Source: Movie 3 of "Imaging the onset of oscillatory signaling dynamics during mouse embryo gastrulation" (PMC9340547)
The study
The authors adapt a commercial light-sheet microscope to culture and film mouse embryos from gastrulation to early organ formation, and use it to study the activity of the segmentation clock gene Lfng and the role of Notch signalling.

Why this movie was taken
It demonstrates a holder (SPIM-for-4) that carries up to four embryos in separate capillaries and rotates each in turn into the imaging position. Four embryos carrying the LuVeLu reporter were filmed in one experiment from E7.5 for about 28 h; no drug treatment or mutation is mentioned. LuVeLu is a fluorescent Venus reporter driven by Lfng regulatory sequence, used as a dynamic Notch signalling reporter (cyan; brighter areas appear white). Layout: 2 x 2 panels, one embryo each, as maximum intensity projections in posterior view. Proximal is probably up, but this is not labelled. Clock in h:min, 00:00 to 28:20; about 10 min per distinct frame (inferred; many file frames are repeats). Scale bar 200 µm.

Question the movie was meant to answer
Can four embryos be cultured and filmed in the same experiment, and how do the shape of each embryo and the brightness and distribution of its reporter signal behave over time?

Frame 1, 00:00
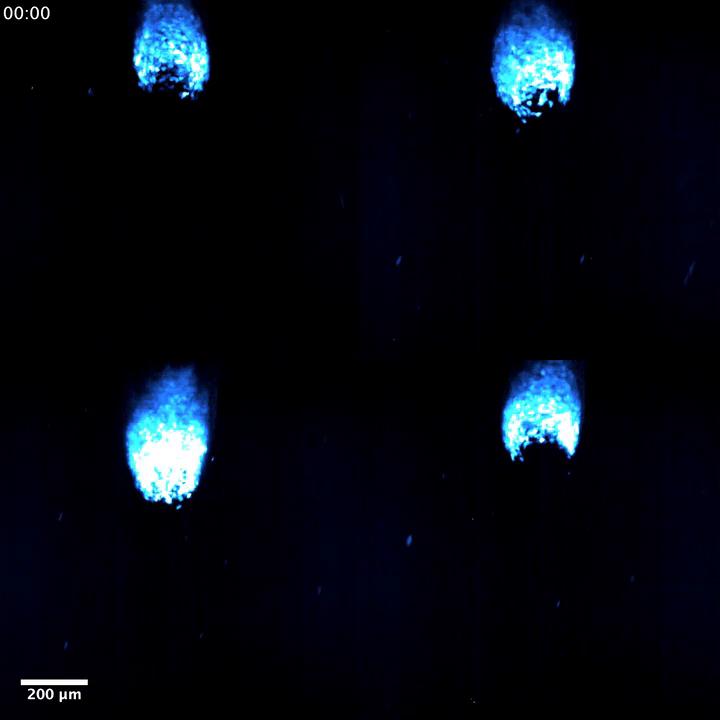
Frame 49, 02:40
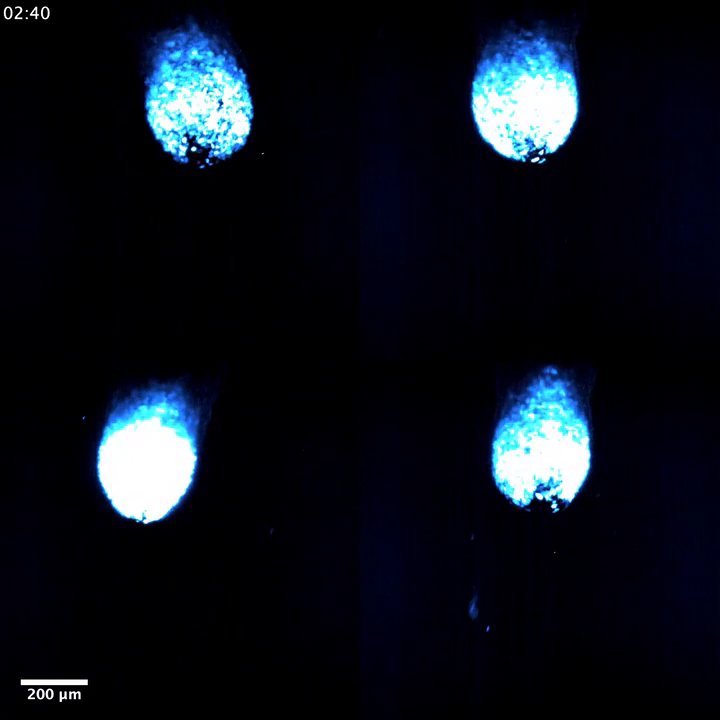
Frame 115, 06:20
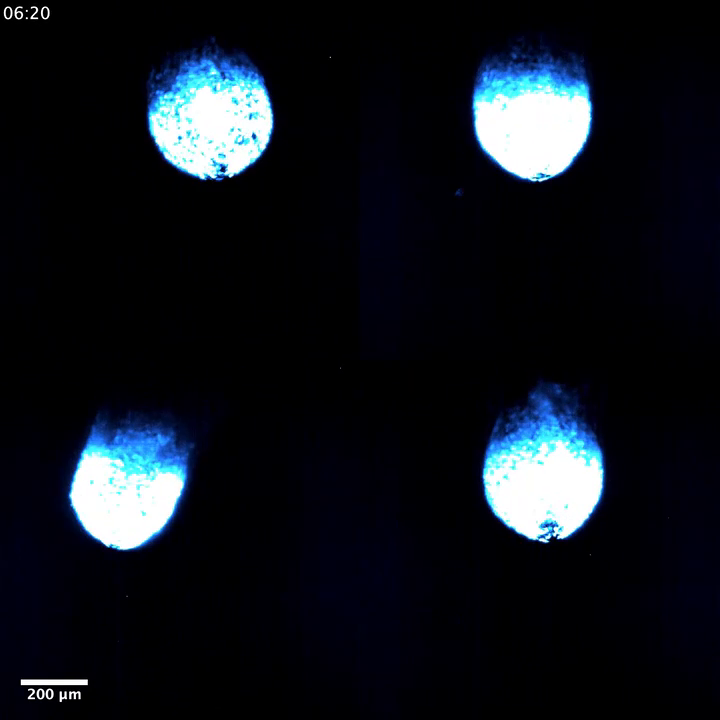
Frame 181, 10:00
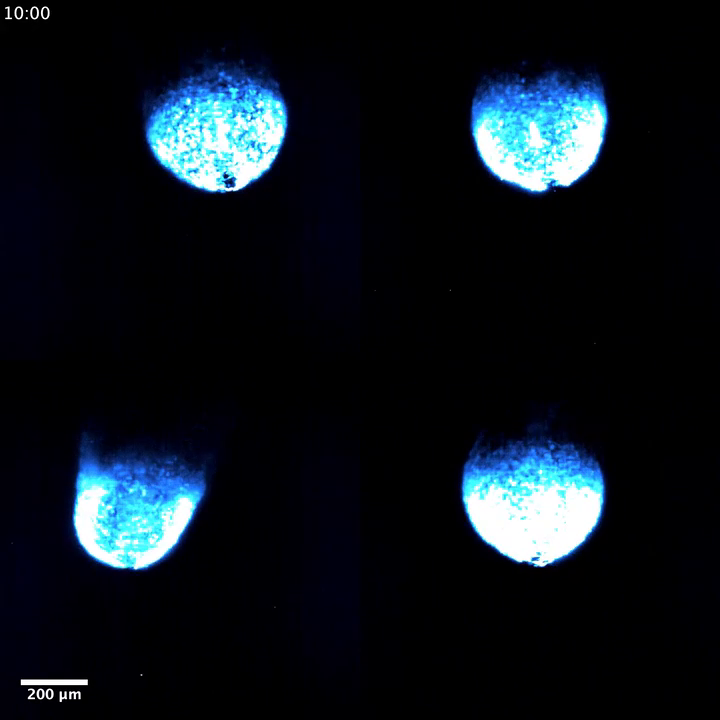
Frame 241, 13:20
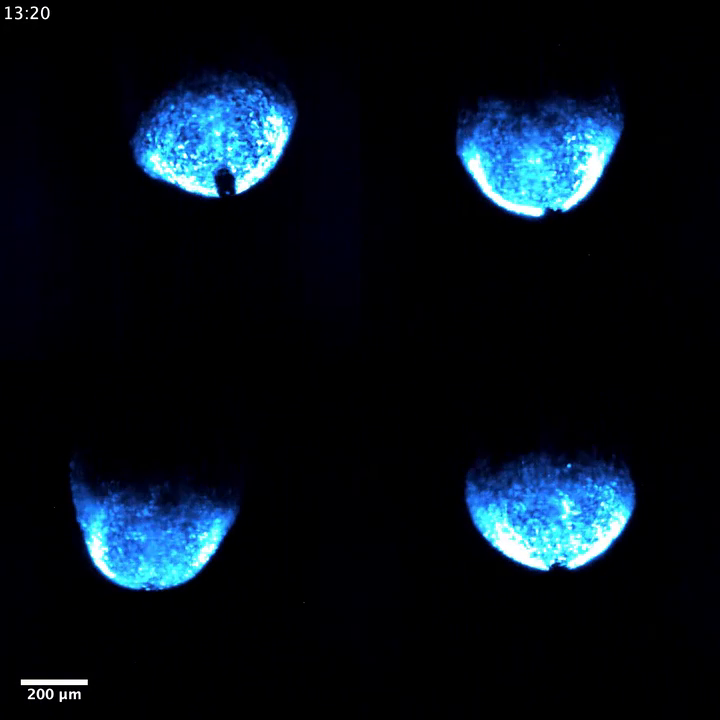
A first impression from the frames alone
One broad Lfng pulse precedes cycling, hours apart between embryos, and ends midline first. Frames: LuVeLu climbs for hours to near-uniform saturation, then falls from the midline and proximal side, leaving bright flanks and distal tissue. The lower-left embryo peaks at about 04:20 and shows the horseshoe by 07:20–08:00. The others peak at about 07:20–09:00. Knowledge: a segmentation-clock cycle lasts about two hours, so this is a different mode of Lfng regulation. Inference: a stage-dependent switch as cells leave the streak. The study's RBPjk-null and DAPT embryos, as cited in the notes, argue against Notch input as the only driver. What turns the pulse on and off is unexplained.

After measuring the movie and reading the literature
Known gene pulse before the segmentation clock starts
In four of four mouse embryos a clock-gene reporter brightens broadly once and fades before the rhythmic waves start, with the most advanced embryo about three hours ahead; the source paper already describes, measures and draws this "pulse".

Three limits come first. The display is clipped, Movie 3 has no nuclear marker to normalise the signal, and nothing here tests cause.

Before the segmentation clock starts, the newly formed mesoderm of the mouse gastrula switches Lfng on broadly, once. This is visible in four of four embryos: the reporter peaks at about 4.2 h in the lower-left embryo and 6.7-7.5 h in the others, then fades. The less clipped proximal tissue peaks at similar times. Regular cycles follow, mostly 2.2-2.8 h apart. The lower-left embryo leads in these too, by about 2.7 h over upper-right and 3.8 h over lower-right, so the offset is best read as developmental stage. With my choice of first wave, the pulse-to-wave lag is about 4.5-5.5 h, near the published median of 267 min. One curve-fit gave larger offsets, about 6 h, so their size depends on method. A dip near 05:00 shared by three embryos coincides with falling background, and all panels brighten at 24:20; I would not read either as biology.

"Ends midline first" holds in a narrow form. Flanks fade after the midline in four of four embryos, though by only 10 min in the upper-left on clipped area. A full sequence across regions does not hold: by intensity, distal tissue falls first in two embryos. In other movies the flank is later in four of four tested, in posterior and distal views. The one nearly unclipped case, DAPT, shows the smallest gap in distal view (0.5 h), so clipping probably enlarges the others.

The source paper already contains the main finding. It names the pulse, quantifies it, and draws it in a scheme as distinct from later oscillations by amplitude and duration (Fig. 4E). It confirms it with mRNA and a knock-in, and finds it in DAPT-treated, Rbpj-null and Hes7-null embryos. Its unclipped traces argue against hidden ordinary cycles, and Hes7-null embryos keep the pulse without waves.

The inferred switch as cells leave the streak is untested here, and the authors argue against a constant delay from ingression, because mesoderm takes about a day to spread and the pulse under 5 h. Notch as the only driver is excluded by the paper itself; what starts and stops the pulse is left open there.

What remains is small: the spatial order of the shut-off is plotted in several published kymographs but not put into words in the passages I read. I score the finding as already in the source paper.

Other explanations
1. Tissue thickness or spreading alone. For: mask area grows in the first 3 h, along with brightness. Against: area is roughly flat from 3 to 10 h while brightness peaks and falls; the paper plots a twofold intensity rise beside an H2B channel. Per-cell test not possible here. 0.05 as main cause.
2. Ordinary two-hour cycles hidden in the plateau. For: clipping; shoulders before the peak, one also in Fig. 2G. Against: unclipped Fig. 2G and 3B show one large peak then much smaller waves; Hes7-null embryos keep the pulse and lack waves 6/6. 0.05.
3. Oxygen, temperature or laser artefact. For: oxygen brightens Venus (Methods, Fig. S6); shared steps occur at about 05:00 and 24:20; all four brighten from time zero. Against: LL peaks and falls while the others rise; waves keep the same offset; fixed-embryo mRNA agrees. 0.03 for the pulse; about 0.75 for the 05:00 dip.
4. Bleaching as cause of the fall. Against: LL falls while the other three, under the same imaging, still rise. 0.03.
5. Projection or clipping as sole cause of flanks outlasting midline. For: flanks are seen edge-on; UL difference is only 10 min by clipped area; the DAPT gap is small. Against: distal views agree in 4 of 4, and DAPT is almost unclipped. 0.2.

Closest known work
PMC9340547 (source, opened): same reporter, pulse, waves and mutants; it reports the finding. Left as new: only the offset among these four embryos and wording for a fading order already plotted.
PMC2739441 (opened in part): in the passages read, embryos lacking all Notch activity show no oscillations, at later stages; no early pulse described there.
PMC2776510 (opened in part): stage-dependent needs for Lfng and Hes7 along the axis; first 7-9 somites form in Notch mutants; no gastrula pulse in the passages read.
PMC3541138 (search abstract only): Hes7 promoter with Tbx6 and Lef1 sites; a lead only.
Jouve 2002 and Riedel-Kruse 2007: known only as cited by the source paper, not opened.

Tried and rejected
A strict order proximal, midline, distal, flank: held by clipped area but failed by intensity half-fall in UL and LR, where distal falls first; dropped. Whole-mask curve-shift fit gave lags of 5.7-6.5 h behind LL, longer than the 2.5-4 h from peaks and waves; set aside because LL's long tail differs in shape, but it means the offset size depends on method. A biological double pulse from the 05:00 dip: unsafe, as three embryos dip together with the background. The knock-in movie cannot test the rise: it starts near the peak with autofluorescence. Five searches found no other report of a gastrula Lfng pulse.

